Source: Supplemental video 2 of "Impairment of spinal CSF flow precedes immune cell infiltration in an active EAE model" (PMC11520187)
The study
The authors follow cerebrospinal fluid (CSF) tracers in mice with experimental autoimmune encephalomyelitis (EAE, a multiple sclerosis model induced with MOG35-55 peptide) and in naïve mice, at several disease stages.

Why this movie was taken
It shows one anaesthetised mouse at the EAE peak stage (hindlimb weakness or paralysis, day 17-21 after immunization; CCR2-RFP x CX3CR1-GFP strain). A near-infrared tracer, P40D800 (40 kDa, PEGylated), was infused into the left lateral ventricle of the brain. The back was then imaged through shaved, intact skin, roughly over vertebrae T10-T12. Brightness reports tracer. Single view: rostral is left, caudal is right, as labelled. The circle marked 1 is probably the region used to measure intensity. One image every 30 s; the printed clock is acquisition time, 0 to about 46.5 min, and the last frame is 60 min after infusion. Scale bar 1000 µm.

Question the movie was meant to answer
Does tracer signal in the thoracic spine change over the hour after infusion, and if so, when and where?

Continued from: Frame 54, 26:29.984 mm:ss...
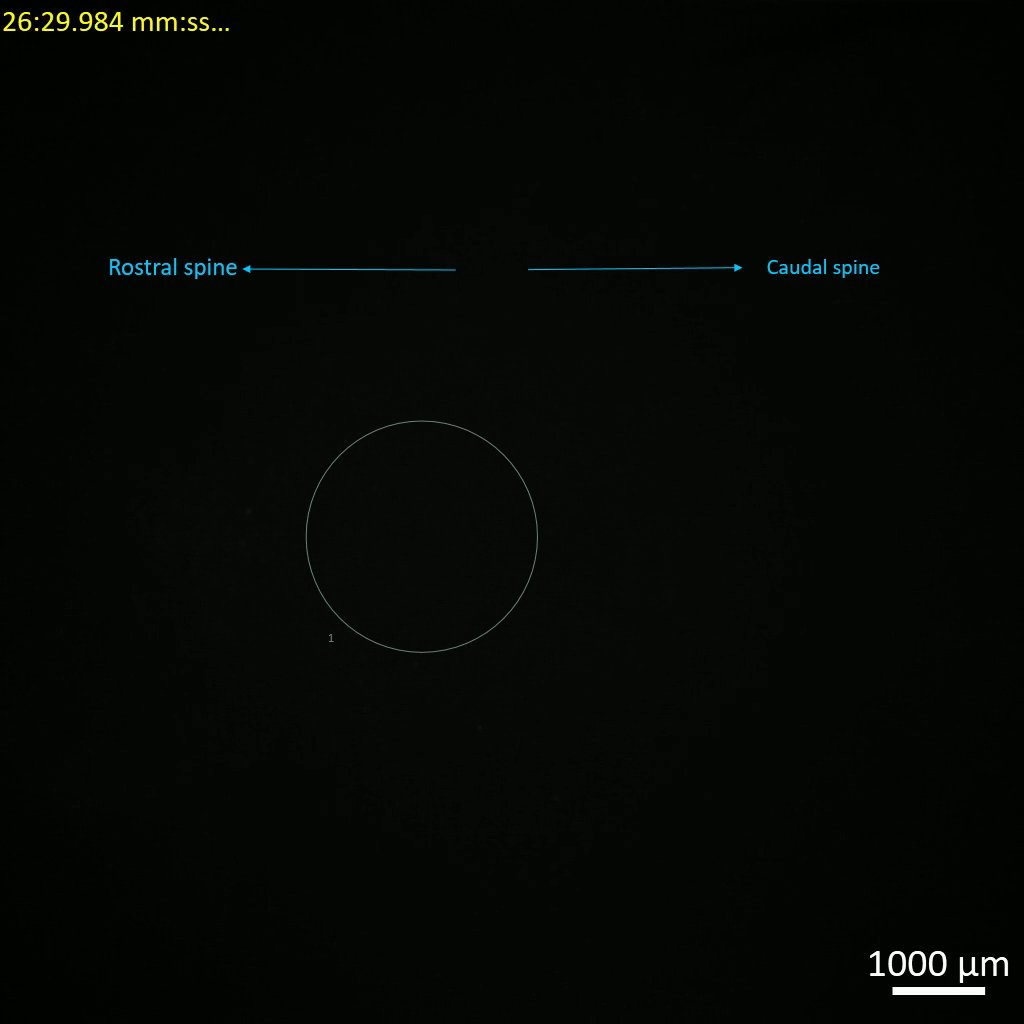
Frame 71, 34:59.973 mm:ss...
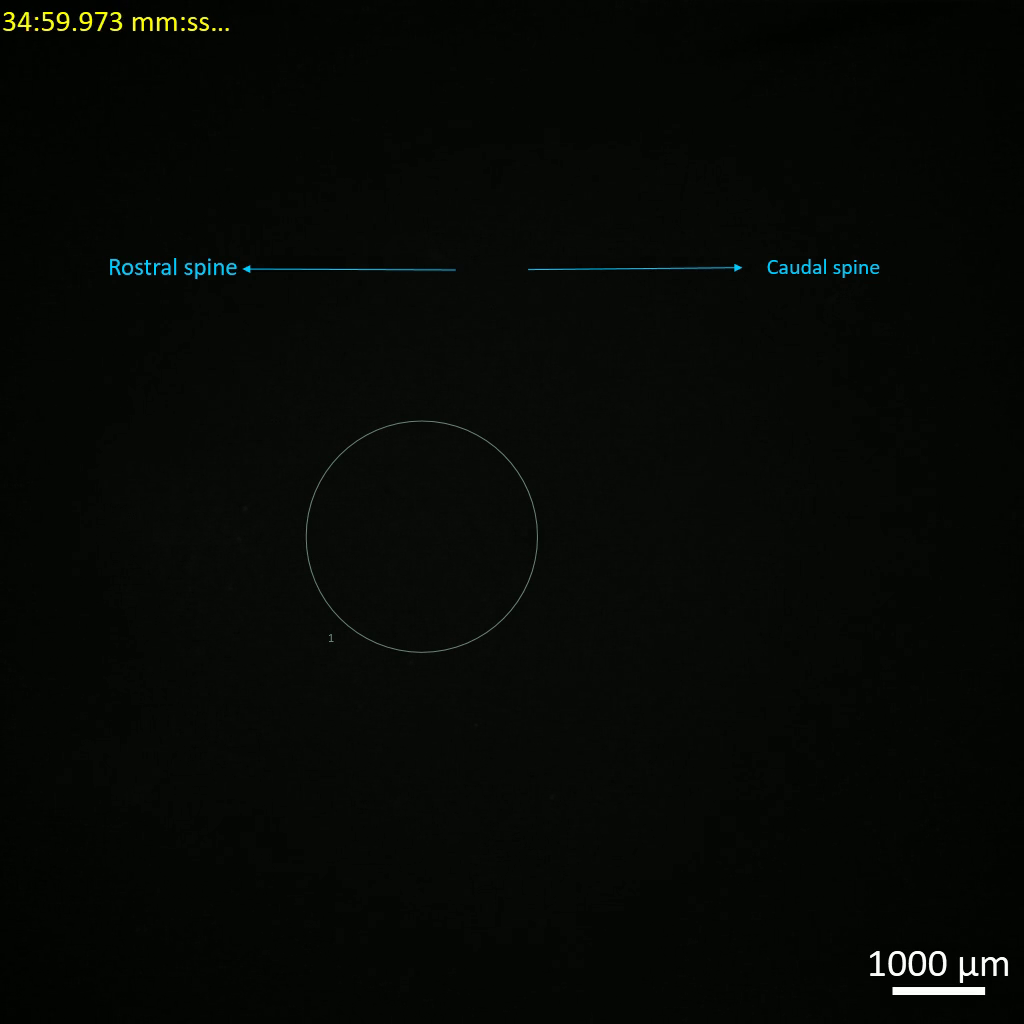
The back tissue around T10-T12 is now steadily gaining signal, while the thoracic CSF space still shows no distinct filling, about 48 min after infusion if the inferred start is right. The measured region has risen to about 1.2 times its lowest level, and tissue rostral, caudal and lateral to it rises with it. The gain has been nearly continuous for about ten minutes after a long flat period, which flicker cannot explain and simple lamp drift explains poorly, though drift is not excluded.

The shape of the rise is informative. Tissue more than 3 mm to either side gains about nine-tenths as much as the measured region. In the study's naive mouse, even when the rise was this small, signal fell to about a third at that distance, because it came from tracer in the spinal canal. The broad rise here therefore fits tracer that drained from CSF into blood and now circulates through skin and muscle, where a molecule this large would mostly stay inside vessels. A little tracer deep in the canal could be added to it. Some CSF outflow probably persists in this mouse despite little delivery to this segment.

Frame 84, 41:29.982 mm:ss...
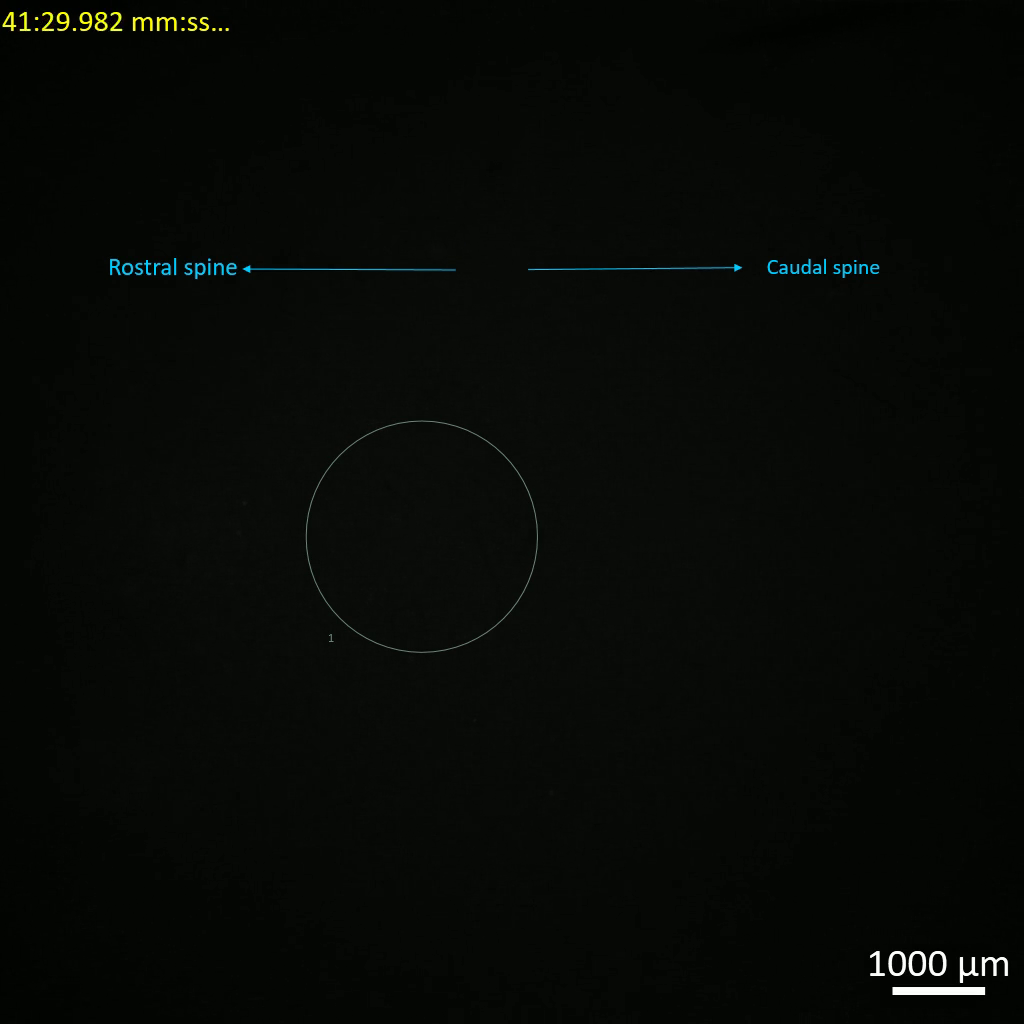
The back tissue around T10-T12 keeps gaining signal at a steady or slightly faster rate, reaching about 1.4 times its lowest level in the measured region, while the thoracic CSF space remains without distinct filling about 55 min after infusion, if the inferred start is right. Rostral, caudal and lateral tissue all rise together. The lit area seems to widen, but tracer need not be spreading outward: an even rise under uneven illumination makes more of the dim edge visible.

A slow, continuing, general rise fits gradual entry of tracer into blood by CSF outflow. In healthy anaesthetised mice the blood signal of a similar tracer also climbs steadily once it appears, and about a fifth of the dose is in the bloodstream by 60 min (PMC5681558). If the same is happening here, outflow from the cranial CSF is working at least in part while the descent to the thoracic cord is not seen. A blood sample would test this. Slow instrument drift and some dilute tracer in the canal remain possible; with no rostral front or midline band, substantial descent to this segment remains undetected, and an EAE effect on it is unproven.

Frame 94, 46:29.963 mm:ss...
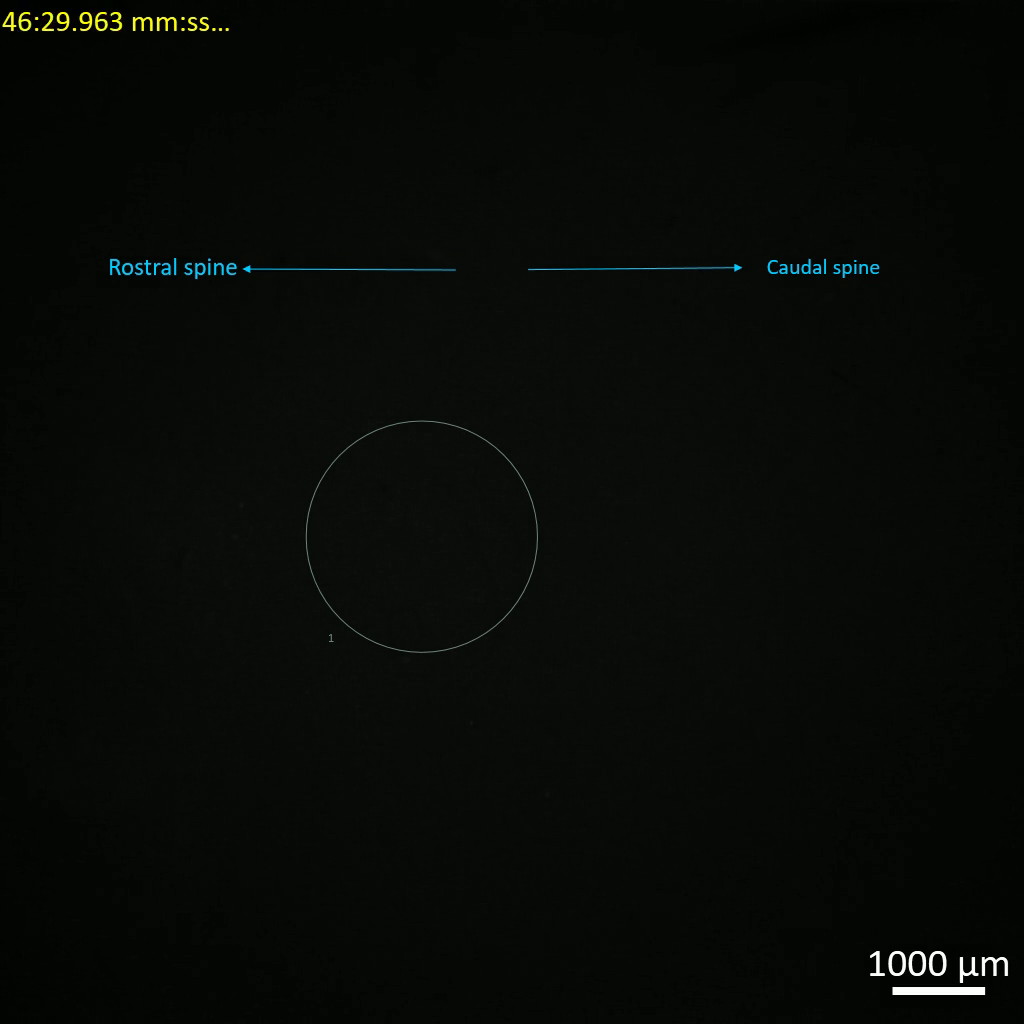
The thoracic CSF space ends the recording, 60 min after infusion, without distinct tracer filling, while the back tissue is still brightening, to about one and a half times its lowest level. The rise is too dim to notice at normal display brightness. The measured region gains hardly more than its surroundings: tissue more than 3 mm to either side has gained roughly four-fifths as much, and no midline band or paired nerve-root spots have formed.

The signal has climbed without a peak or fall, so no concentrated pulse of tracer passed T10-T12. In the study's naive mouse the same level filled from about 18 min after infusion as a bright, tapering midline band and saturated the display, more than a thirty-eightfold rise, before 45 min. Against that, this mouse shows a near-complete failure of spinal delivery, with a late general rise best explained by tracer reaching blood through CSF outflow; dilute canal tracer or drift could contribute. Inflamed spinal meninges or a swollen cord at peak EAE could block the descent, but with one animal of each kind and no proof of successful infusion, the cause is not shown.

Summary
CSF carries tracer from the lateral ventricle through the cisterns and, if conditions allow, down the spinal subarachnoid space; cranial, nerve-root and lymphatic outflow remove it along the way and pass it to blood. At peak EAE, inflamed meninges and a swollen cord could hinder the descent.

In this mouse, the thoracic CSF space never showed distinct filling. Over the first 9.5 min on the clock (about 13 to 23 min after infusion, if the last frame is 60 min) the back dimmed by a few percent, probably as autofluorescence bleached, and it then stayed flat beyond 17 min. From about 23 to 28 min on the clock a small rise began and continued to the end: about 1.04 times the lowest level at 26:30, 1.2 at 35:00, 1.4 at 41:30 and 1.5 at 46:30. It was broad, with no rostral front, midline band or paired nerve-root spots. Slow entry of tracer into blood is the most plausible source; dilute tracer in the canal or instrument drift could contribute. No concentrated pulse passed T10-T12.

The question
Thoracic signal shows no obvious change at normal display brightness, as the authors report, but a late rise to about 1.5 times the lowest level can be measured. It spreads over the whole imaged back, with tissue more than 3 mm lateral gaining about four-fifths as much as the measured region, so it does not look like canal filling. The study's naive mouse differs sharply: signal began to climb clearly about 18 min after infusion, formed a midline band that extended caudally, and saturated the display, more than thirty-eightfold above its start, before 45 min. If both movies are displayed alike, this mouse's final gain is under 2% of that. Spinal delivery to T10-T12 therefore failed almost completely here within the hour. The comparison is one animal against one, misses roughly the first 13 min and has no proof of infusion, so it fits impaired descent in EAE without proving it.

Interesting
1. The back brightens from about 36 to 41 min after infusion without a consistent rostral-to-caudal order. In healthy mice a similar tracer appears in a leg vein at about 25 min and climbs steadily (PMC5681558). Tracer may therefore be leaving the CSF to blood while spinal descent is blocked. Confidence in the rise is high, in a blood source moderate to low. Timed blood samples, simultaneous imaging of a leg vein, and an uninfused control for drift would test it.

2. Tracer that cannot descend must stay in the cranium or leave by another route. In glioma-bearing mice the reverse happens: blocked cranial outflow redirects tracer into the spine (PMC6794292). During EAE, lymphatic vessels near the cribriform plate expand and drain CSF (PMC6335416), which could favour cranial exit. Confidence that this explains the dark spine is low. Imaging the skull base and cervical nodes alongside the spine, or infusing tracer into the lumbar CSF, would separate diversion from obstruction.

3. Faint specks, probably on the skin, shift rostrally and sideways by about 0.4 mm in all, faster early on. The naive mouse's skin marks also shift rostrally and sideways, by one to two tenths of a millimetre over the later part of its recording, so paralysis is not needed to explain it; settling under anaesthesia or stage drift is likelier. Confidence in the shift is high, in its cause low. Skin markers and a fixed reference would test this.

